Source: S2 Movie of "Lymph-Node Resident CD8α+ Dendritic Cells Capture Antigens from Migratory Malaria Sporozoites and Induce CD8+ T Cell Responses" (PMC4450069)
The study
The authors deliver Plasmodium berghei sporozoites to mouse skin, by needle or by infected mosquito bites, and use modified parasites, mice lacking particular immune cells, and fixed and live imaging to study how CD8+ T cell responses to the parasite begin.

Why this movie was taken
It is part of the live description of sporozoites in the lymph node draining the skin. Two-photon intravital imaging of the popliteal lymph node of an anaesthetised CD11c-EYFP reporter mouse, about 3 h after bites by infected mosquitoes. Green: CD11c-EYFP cells (dendritic cell reporter). Red: GFP-expressing P. berghei CS5M sporozoites, pseudo-coloured. Blue: lymph tracer (Qdot-705, injected subcutaneously). Stacks of 30 µm were taken every 40 s for about 40 min. The file opens with a text card; the last frame has a 10 µm scale bar and a clock reading 0:37:50 (h:min:s). Whether the file contains zooms, pauses or repeats is not stated.

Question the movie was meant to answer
How do sporozoites and CD11c-EYFP cells behave in the draining lymph node after mosquito bites?

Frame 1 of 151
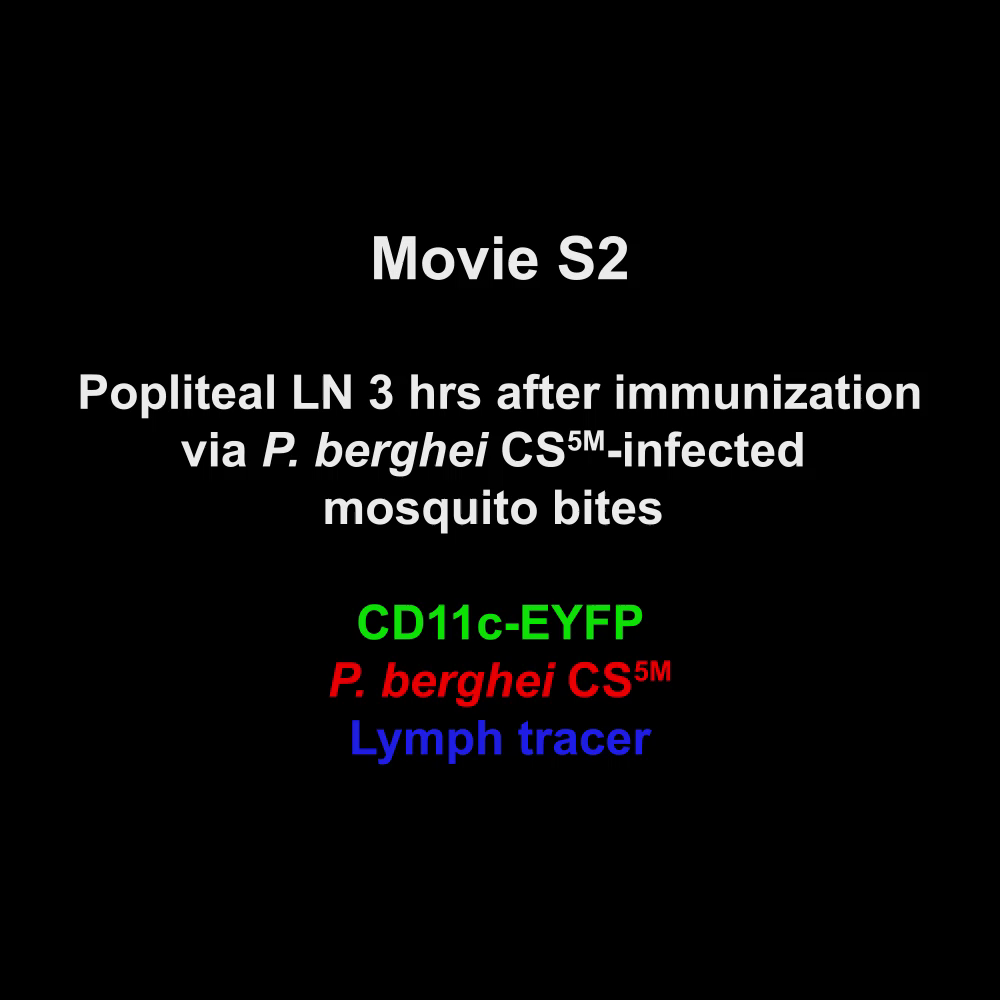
The system is the popliteal lymph node of a mouse about three hours after infected mosquitoes bit the skin it drains. Mosquitoes deposit sporozoites, motile crescent-shaped cells, in the dermis. In other work, most that leave the skin glide there on an actin-myosin motor; some enter blood vessels and travel to the liver, while others enter lymphatics and are carried to the node. Afferent lymph first fills the subcapsular sinus, where macrophages and dendritic cells sample it; T cells are primed deeper, in the paracortex. Dendritic cells can take up parasite material and present its peptides to CD8+ T cells. Antigen could reach them with sporozoites arriving in lymph, or later inside dendritic cells migrating from skin, which usually takes many hours.

The experiment asks whether parasites are present and moving in the node, and whether they meet dendritic cells. CD11c-EYFP reports mainly dendritic cells, though some node macrophages also express it; GFP reports CS5M sporozoites, and Qdot-705 the lymph-accessible spaces and cells that have taken it up.

This frame is only the text card, confirming node, timing and labels. It shows no tissue yet, so sporozoite motility, cell contacts and lymph distribution cannot be judged.

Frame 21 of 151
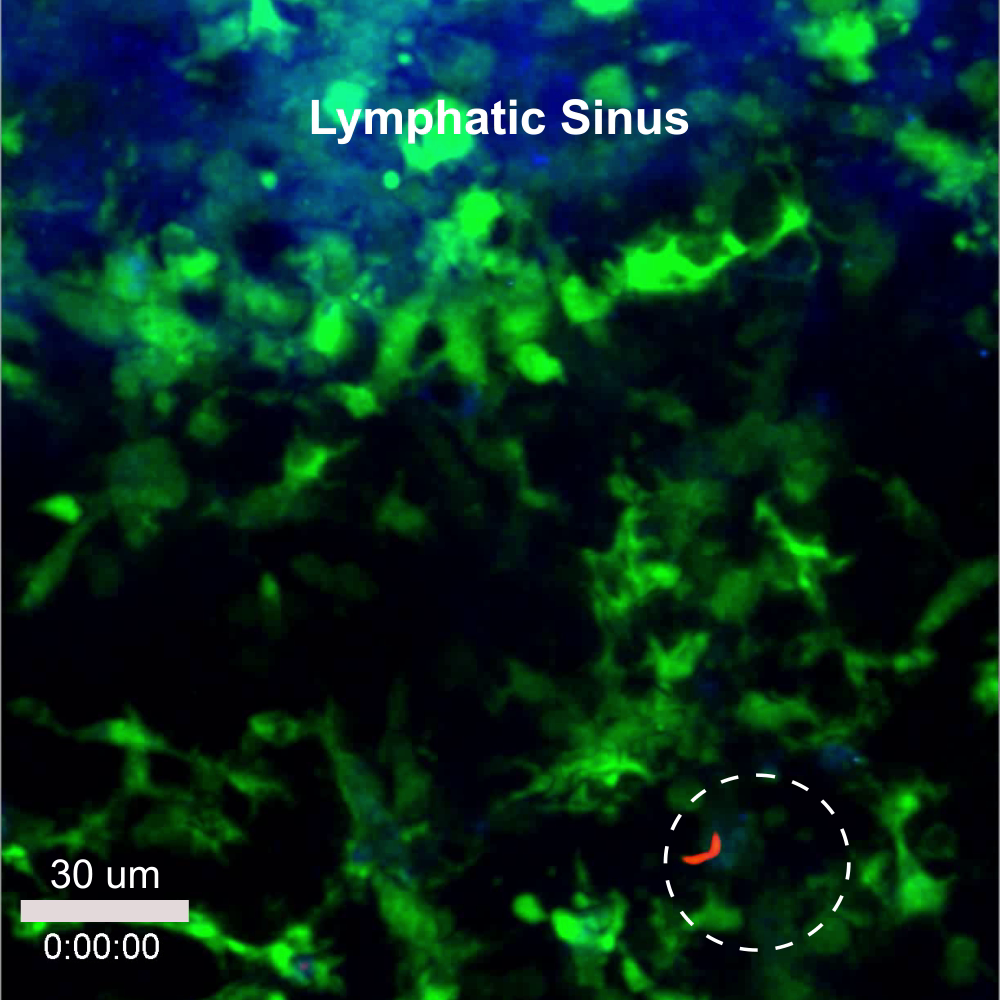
By about three hours, at least one sporozoite has reached the node and lies in the tissue beyond the lymph-filled space. Qdot tracer fills the labelled lymphatic sinus, while the circled parasite sits roughly 100 µm from its main edge. It is still a slender, bent cell about 9–10 µm long, so it has probably not been digested, though one time point cannot show whether it is alive or gliding. It probably came in lymph and then crossed the sinus floor under its own motility. Arrival through a smaller lymph channel is possible, since a faint tracer patch about 7 µm wide lies beside its bend; that patch carries dim EYFP and may instead be a cell that has already taken up tracer.

CD11c-EYFP cells crowd the sinus border as bulky, rounded bodies, some perhaps macrophages, and deeper in form a looser network of branched cells typical of dendritic cells. The sporozoite lies in a gap in that network, with no clear contact with a bright cell, although depth within the 30 µm stack is unresolved.

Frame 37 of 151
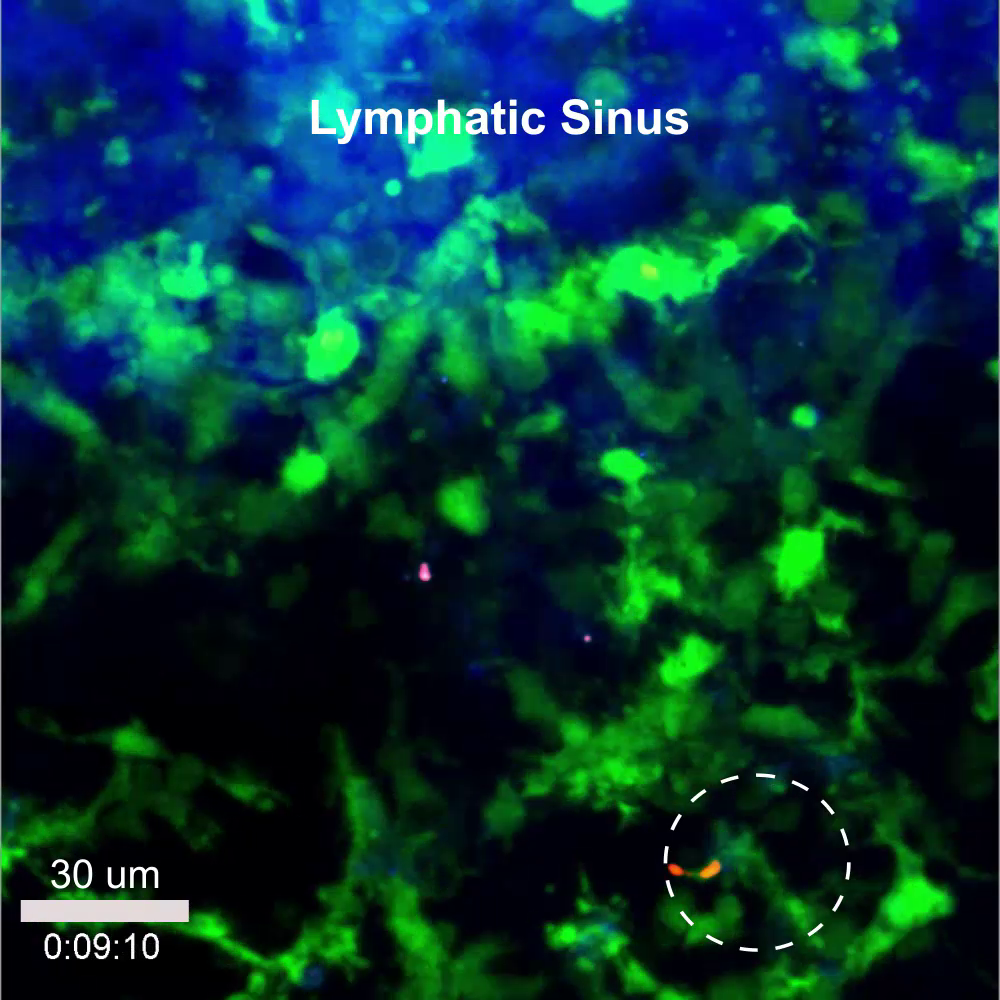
A CD11c-EYFP cell reaches the sporozoite and touches one end of it by 0:06:23. Until then the parasite keeps changing posture but hardly travels. It opens from a sharp bend to a more upright form, bends again, then settles into a shallow U, ending about 4 µm from where it began. This suggests it is alive and flexing or making slow, tethered movements; sporozoites gliding in skin cover 1–3 µm per second (PMC4594146). Sampling every 40 s could hide brief circling.

The contacting cell forms over the tracer patch already beside the parasite: the patch stays within about 1 µm of one spot while the EYFP over it more than doubles. The cell has therefore probably taken up lymph tracer and was close by from the start, brightening as more of it moved into the imaged depth. EYFP then overlaps the touched end, and the parasite's middle dims, so early wrapping is possible; a middle lying outside the imaged volume would look similar.

Nearer the sinus, CD11c cells remodel more than they migrate: one drops its branches and becomes compact. Sinus tracer rises by about 60% to 0:06:47 and then begins to fall, while border-cell EYFP goes on rising, so one shift in focus or gain does not explain both; fluctuating lymph delivery might contribute. The fleeting specks register in the tracer channel as well, unlike the parasite, so they are probably not parasites.

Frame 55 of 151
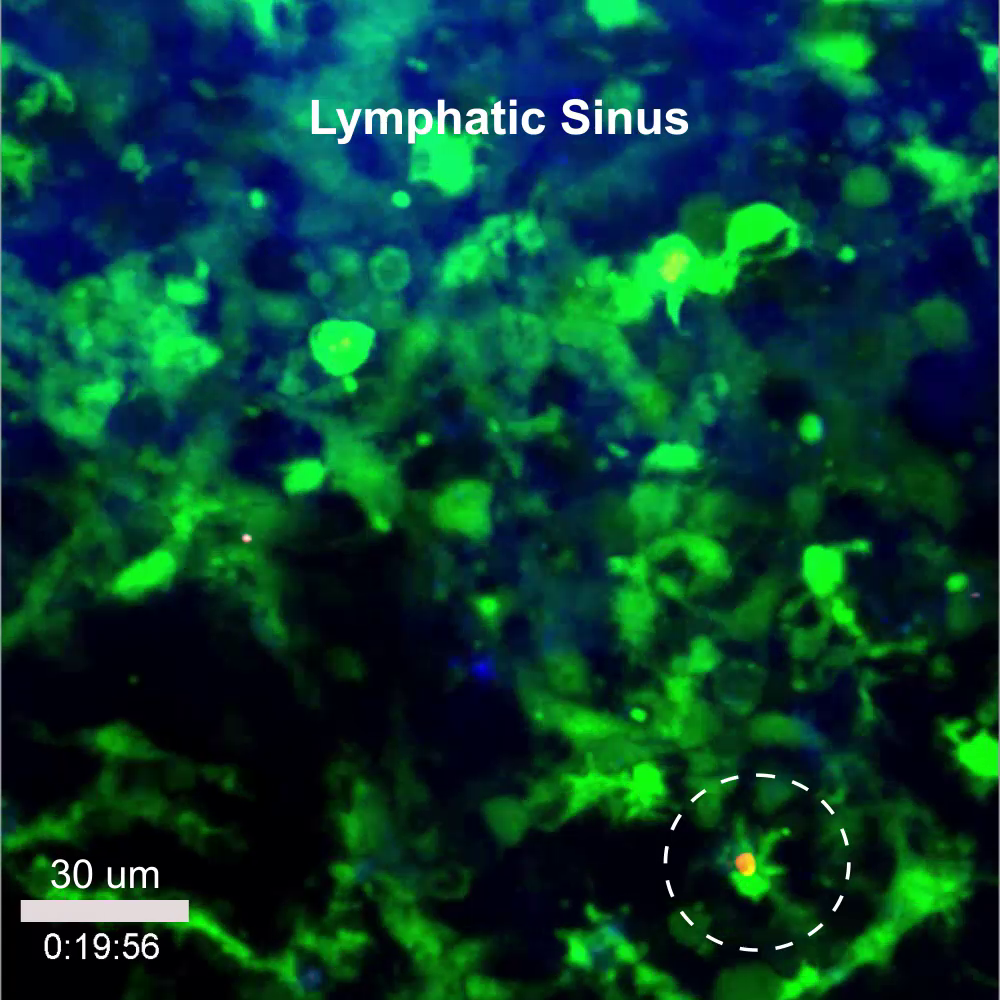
A CD11c-EYFP cell now appears to take in the sporozoite, making the contact seen earlier more convincing. The contacted end merges with EYFP and moves into the cell body while the other end still trails free at 0:12:46. Within the next two minutes the tail disappears and the parasite becomes a compact body about 4 µm across, which stays with the cell through 0:19:56. The contacted end travels into the tracer patch that lay beside it, while the patch itself stays put, so the parasite is drawn to an anchored cell that has probably sampled lymph; a tracer-filled channel underneath could look alike. The cell gathers around the parasite, then puts out branched processes, a dendritic-cell-like shape.

End-first phagocytosis, with the actin-driven membrane closing around the parasite, probably explains this. The sporozoite may also have entered actively, since sporozoites can traverse cells. A curled or end-on parasite lying against the cell would look similar in a projected stack. Persistent GFP shows that the parasite has not been fully degraded; neither death nor antigen presentation is shown.

Nearby, another CD11c cell lengthens a process from an anchored body, consistent with local probing. Border-cell spots sit only over the most intense EYFP and are weaker than the parasite, so EYFP bleed-through is likelier than ingested parasite.

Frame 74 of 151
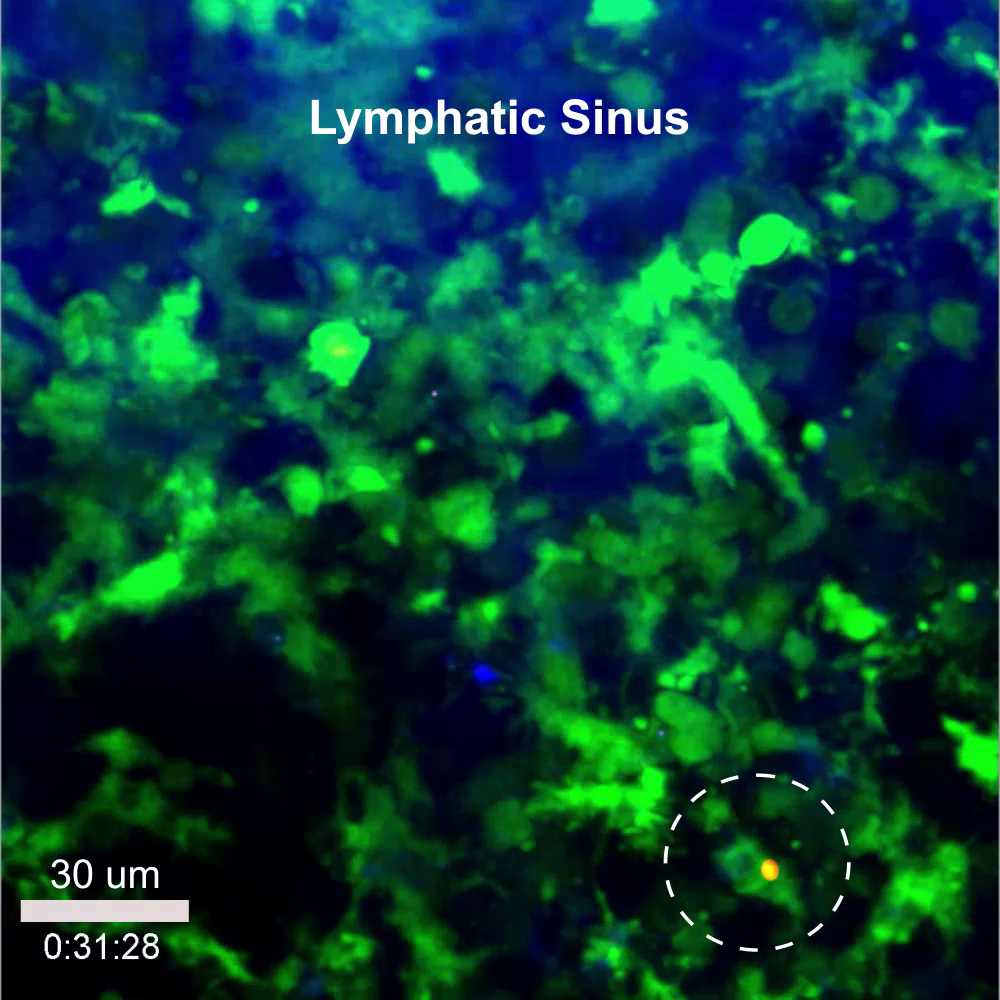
The sporozoite stays compact and associated with the CD11c-EYFP cell for another 11 minutes, which strengthens the case for uptake. Before contact it changed posture between time points; now it remains a 3–4 µm body that drifts only about 4 µm, and its signal coincides with EYFP most strongly until about 0:28. A briefly curled or end-on parasite is therefore less likely, and a parasite confined in a phagosome and perhaps dying is more so. Spectral overlap could contribute to the coincidence, and GFP persists, so complete digestion is not shown. The host's compact body and branches give way to a thinner spindle that includes the stationary tracer patch, as expected if the cell spreads out around its cargo.

At the sinus border, a thick CD11c-EYFP arm roughly 35 µm long is present at nearly full length by 0:21:55, one 48-second step after it was not visible there, and then persists. Growth that fast is unlikely, so an existing cell or arm probably moved into the imaged depth; a border-cell spot and a short process vanish in the same step. A smaller cell elongates, touches the arm, then becomes compact again, so local crawling and probing continue without the parasite. Sinus tracer falls to a low near 0:27 and begins to recover.

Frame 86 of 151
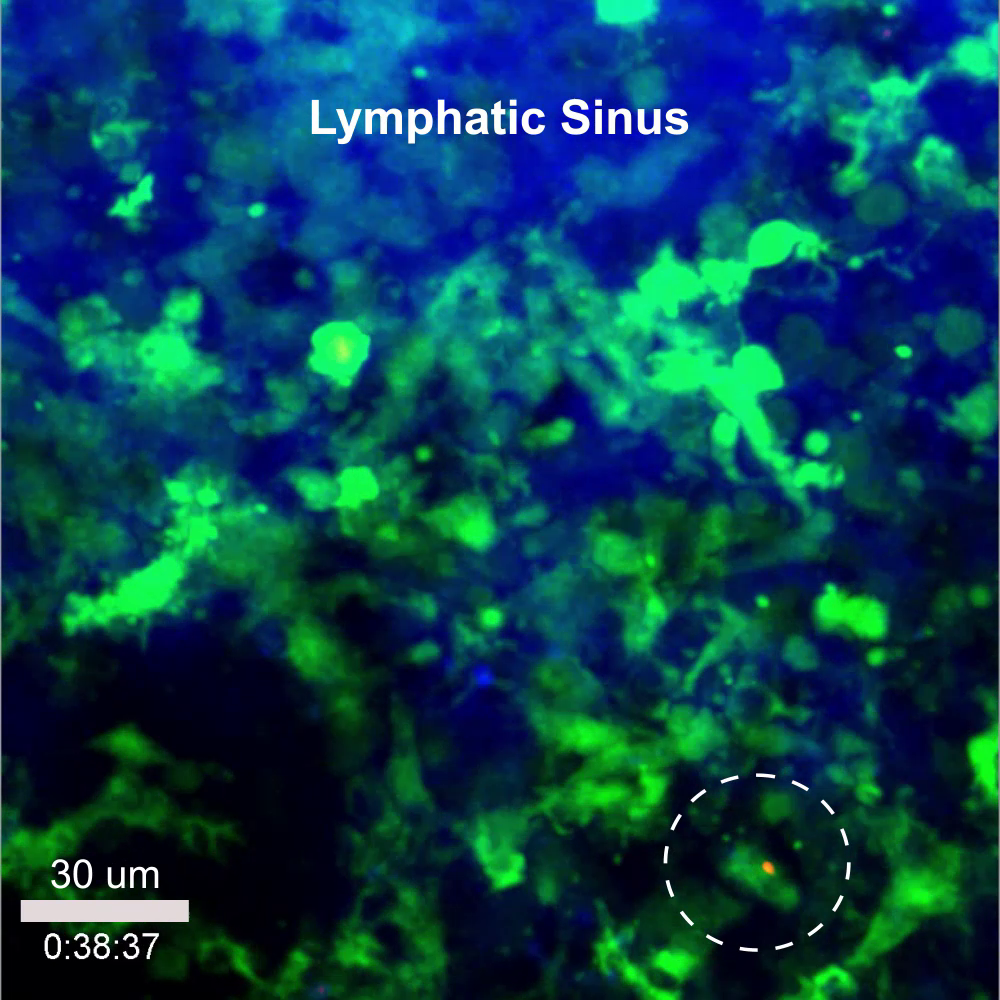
The CD11c-EYFP cell still holds the sporozoite, whose GFP-reporting body now shrinks, as expected if it is being broken down inside a phagosome. The body stays about 3–4 µm across and within roughly 1 µm of one spot until about 0:36, then its projected area falls by about a third by 0:37:50 and halves again by 0:38:37, when it is only about 2 µm across. The host cell remains around it as a faint, elongated body. Acidification would quench GFP and proteases would destroy it, but that loss is usually gradual. Neighbouring deep cells keep their EYFP, so a general loss of focus does not explain the decline; the host itself dims slightly, and the last step is a single time point that a turn or a small move in depth could exaggerate. Parasite death remains unproven.

Lymph tracer more than doubles in the sinus between about 0:27 and 0:34 and spreads into the deeper tissue, well before the parasite's signal falls, which probably reflects renewed tracer delivery or slow percolation.

At the sinus border, a rounded CD11c body swells beside the base of the long process from about 0:34, making it look forked; this could be a new lobe or a second cell crawling against it. A bright cell deeper in draws in its trailing arm and becomes two-lobed, so local remodelling continues without much migration.

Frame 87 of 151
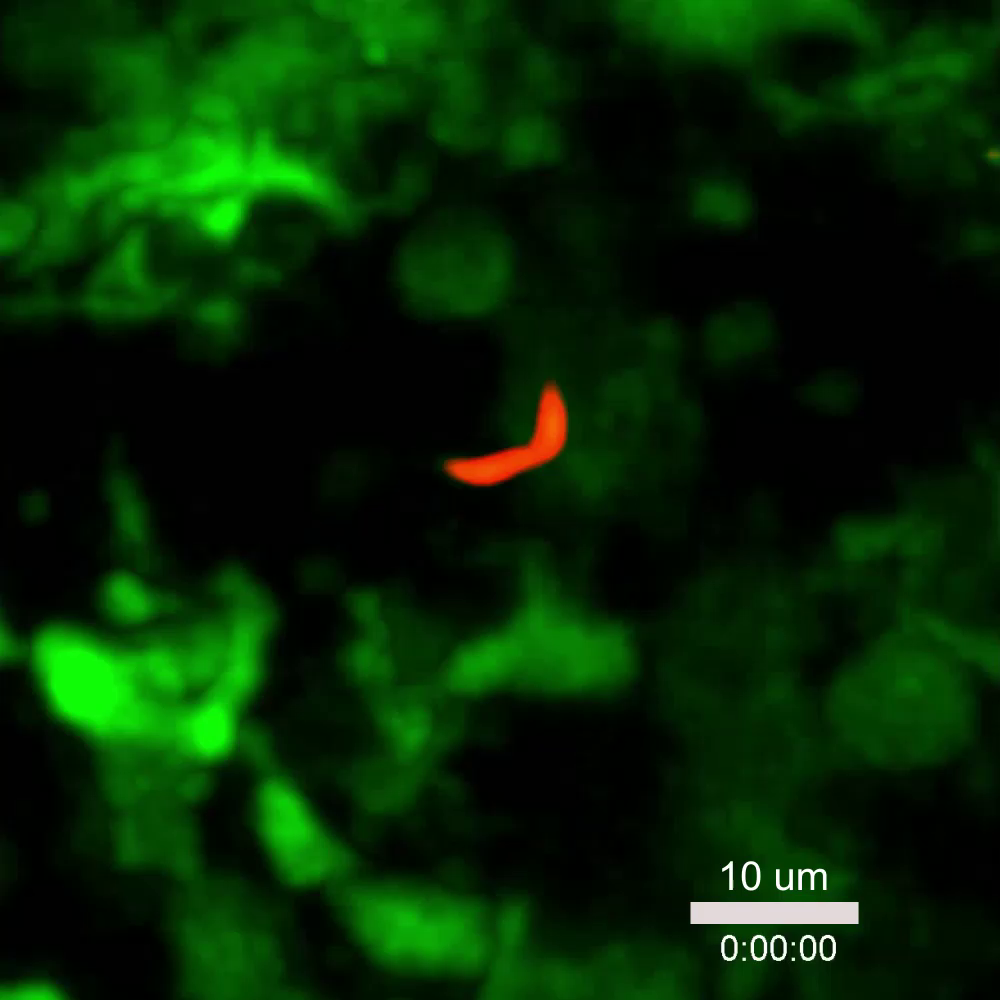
The clock returns to 0:00:00, so the sporozoite has not re-emerged from its host cell. This is the same recording of the same parasite, enlarged about threefold and without the lymph tracer: the parasite's shape and the surrounding CD11c network match the earlier view.

Before uptake, the sporozoite is intact: about 9–10 µm long, under 2 µm wide, with strong, even GFP and a sharp bend. Its pellicle and subpellicular microtubules normally hold a gentle crescent, so this kink suggests active flexing or squeezing through a tight space, though a curve seen in projection could look similar.

The closest well-labelled CD11c-EYFP cell sends a faint process to within roughly 5 µm. A dim EYFP haze lies against the bend, where the wider view showed the faint tracer patch, so a weakly labelled or out-of-focus cell that has taken up tracer is probably already beside the parasite; contact cannot be confirmed without depth. Small, faint rounded cells around the gap may be low-expressing leukocytes.

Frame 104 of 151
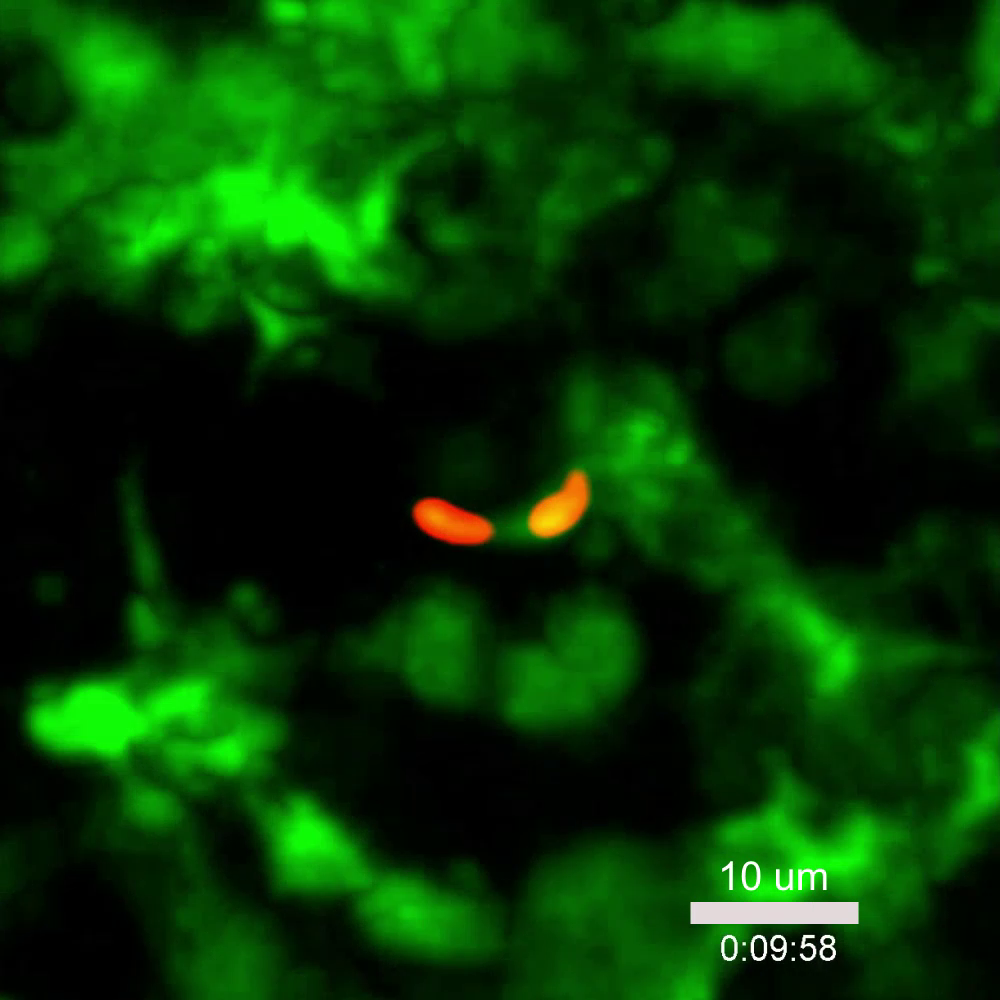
A CD11c-EYFP cell reaches the sporozoite and engages one end of it. It comes into view by about 0:04 where the dim haze lay, has an edge within about 1 µm of the parasite at 0:05:36, touches the nearer end by 0:06:23 through a thin arm, and stays attached. The well-labelled cell that first seemed closest is not the one that makes contact: its process disappears, and it lengthens and then rounds up nearby.

Before contact, the sporozoite straightens its kink by 0:02:00, bends again at 0:05:36 and then lies as a smooth arc, while its body shifts only a few micrometres. Thin waists or gaps come and go and change ends: far from the haze at 0:00:24 and 0:02:00, nearer to it at 0:04:24, and absent at 0:02:48. Sporozoites can constrict when crossing barriers, but one tight gap would move steadily along the body, so flexing out of the imaged depth or moving during the scan is likelier.

By 0:09:58 the contacted end overlaps EYFP, and a faint EYFP strand spans the parasite's dimmed middle. The other end, with similar GFP, carries only about half as much EYFP signal, so GFP spillover alone does not explain the overlap. This fits a membrane sleeve beginning to wrap it. Both halves follow one arc, so breakage is unproven; GFP–EYFP signal separation could also hide the middle.

